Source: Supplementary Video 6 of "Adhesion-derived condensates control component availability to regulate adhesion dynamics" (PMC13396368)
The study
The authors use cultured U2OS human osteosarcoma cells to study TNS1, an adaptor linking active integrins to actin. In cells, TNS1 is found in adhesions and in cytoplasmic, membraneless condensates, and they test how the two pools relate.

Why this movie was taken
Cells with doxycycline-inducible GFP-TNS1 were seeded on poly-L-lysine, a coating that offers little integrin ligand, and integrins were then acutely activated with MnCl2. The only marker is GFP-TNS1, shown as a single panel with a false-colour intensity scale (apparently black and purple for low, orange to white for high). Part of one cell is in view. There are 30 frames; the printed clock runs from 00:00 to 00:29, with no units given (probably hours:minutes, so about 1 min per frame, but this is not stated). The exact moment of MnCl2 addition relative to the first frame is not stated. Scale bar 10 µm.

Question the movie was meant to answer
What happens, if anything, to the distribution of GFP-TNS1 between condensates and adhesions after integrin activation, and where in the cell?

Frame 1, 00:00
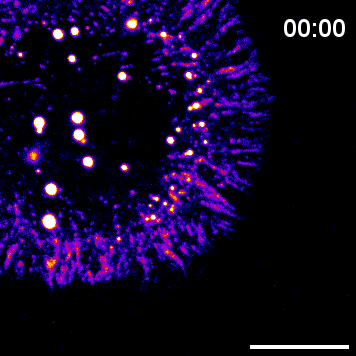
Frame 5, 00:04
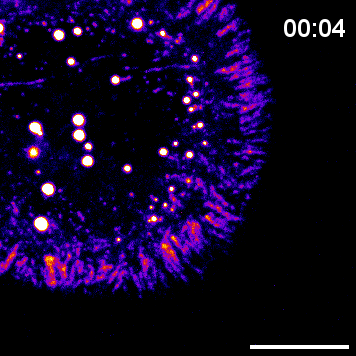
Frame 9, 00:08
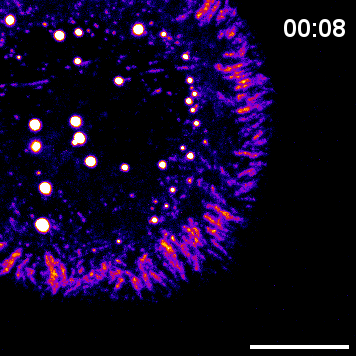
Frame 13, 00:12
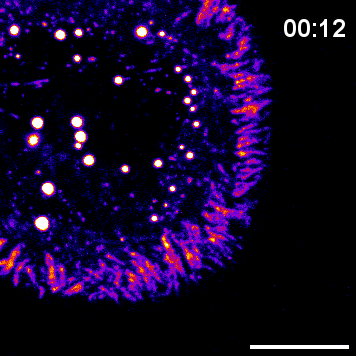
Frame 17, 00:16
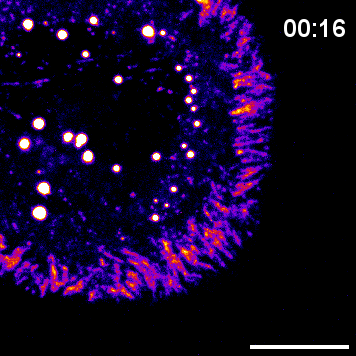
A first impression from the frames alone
Small droplets vanish while larger neighbours survive and grow: coarsening could mimic transfer to adhesions. Seen: the junction cluster starts with about half a dozen or more small droplets. The faintest are lost mainly by frames 9-13, and several survivors in the same patch look larger by frame 30. Known: in a condensate population, Ostwald ripening dissolves small droplets and feeds larger ones through the dilute phase. Inference: a size-dependent fate would explain both early loss and later growth with one process, whereas a direct droplet-to-adhesion drain explains only the loss. Adhesions could still act as a competing sink early on. A slow focus change could also enlarge survivors.

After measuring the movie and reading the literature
Small droplets fade, but some grow back
In one cell after integrin activation, most of the smallest tensin droplets near the edge shrank or vanished while two close neighbours grew, but two small survivors later grew back alongside the larger ones, so coarsening alone does not explain the movie.

The first reader saw small droplets vanish near the curved junction while neighbours survived and enlarged, and proposed that droplet coarsening could mimic transfer to adhesions. The movie shows one cell. Three tests the mechanism needs could not be run: the dilute phase is clipped to black, droplet cores are saturated in one plane, and no PLL cell without MnCl2 was filmed. Cause is therefore inferred throughout.

Both halves of the observation are there. In the patch, four small droplets lose 41-86% of their estimated signal by frames 10-14, while two bright neighbours gain 1.4- to 1.6-fold and end at 2.4- to 2.7-fold (visible).

The size rule is not established. Over 19 compact rim droplets the correlation of starting size with early change is 0.19 (p=0.44). The automatic count is 6 of 9 small against 2 of 10 larger droplets shrinking; correcting two captured fits by eye makes it 8 of 9, but that and the size cut are post hoc. Two droplets of equal starting size in the patch had opposite fates. Distance to adhesions did not predict fate either.

The useful new detail comes later. Two small survivors, (165,203) and (156,198), reach a minimum around frames 10-12 and regrow more than two-fold as their large neighbours grow. Of 11 rim droplets reliably fitted to the end, 9 rise after frames 10-14, and 5 dip first. Coarsening in a closed pool should finish off the smallest rather than revive them. It may act early in this patch but does not explain the whole movie.

A changing shared supply fits best, at about 40%. Adhesion signal climbs steeply until about frame 15 and then nearly levels off. Against this, regrowth starts slightly before the plateau, two growers never dip, and one small spot outside the cluster, (118,238), also dips and recovers, which leaves local height changes open. Two interior spots fade throughout, which argues against a global focus change. Material from fading inner streaks is a serious alternative for one grower, and early fusion may help another.

None of the four other movies opened repeats the treatment. Untreated droplets in Video 7 are stable but none starts small; Video 3 shows growth beside some loss without MnCl2.

The paper reports peripheral disassembly feeding the cytoplasmic pool near adhesions, and expressly no direct fusion. In the passages and figures I read there is no size-resolved fate, growth or regrowth; Supplementary Fig. 7G-H was not available. The nearest paper is the source itself. Neighbour growth and regrowth in one cell remain as the new part, of a known kind.

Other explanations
1. Ostwald-type coarsening alone: about 10% alone, perhaps 35% as a contributor. For: four small droplets lose while two bright neighbours gain in the same patch. Against: no significant size correlation; an equal-sized pair has opposite fates; 2 small survivors regrow beside growing large ones; the largest perinuclear droplets show no consistent gain (weak because saturated and mobile).
2. Droplets inherit TNS1 from dissolving inner adhesions: about 20%. For: (172,188) sits at the tip of a streak that fades over frames 1-9 as it grows; it could explain the opposite fates of the equal-sized pair; Video 3 is described as condensate formation on adhesion disassembly. Against: (156,198) also touches a streak but shrinks; growth continues after the streaks are gone.
3. Fusion: about 10% as main cause; possible for (153,217) early. Against: no visible partner for (172,188) or for growth after frame 12.
4. Focus, local height or display change: about 20%. For: single plane, saturated cores, frame 11 dimming; small spot (118,238), outside the cluster, also dips and partly recovers (3.2>1.5>2.3), which could be local height. Against: (20,54) and (38,170) keep fading while rim spots regrow; (165,203) is narrower, not broader, at its dimmest (1.29>1.18>1.39).
5. Continuing induced expression adding supply: possible contributor to late growth, not testable.

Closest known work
Nearest, opened: PMC13396368 (source, same movie). Same: peripheral droplet loss with adhesion gain through the cytoplasmic pool. Left as new, in one cell: simultaneous growth of two close neighbours, and later regrowth of two small survivors. Also opened by keyword: PMC12637021 (tensin3; spheres released from adhesions and fusing, more on soft substrates) and PMC12201949 (p130Cas droplets budding from adhesions); neither gave a passage on ripening. Not opened, abstract openings only: PMC7360362, PMC8217494, PMC13643503 (condensate size control and resisting or reversing Ostwald ripening).

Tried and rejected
Size versus fate and distance versus fate were both tested and neither was significant. Automatic linking misread two surviving mobile droplets, (178,129) and (194,55), as lost; both were re-followed with anchors. Fits that jumped to bright neighbours were rejected: (194,125), (146,219), late (178,129), late (150,205), and rim totals after about frame 26. (190,152) is lost to tracking at frame 24 and is left out of the 11. Video 7 tracking first split saturated discs and was replaced by connected-blob areas; that script failed on the main movie.

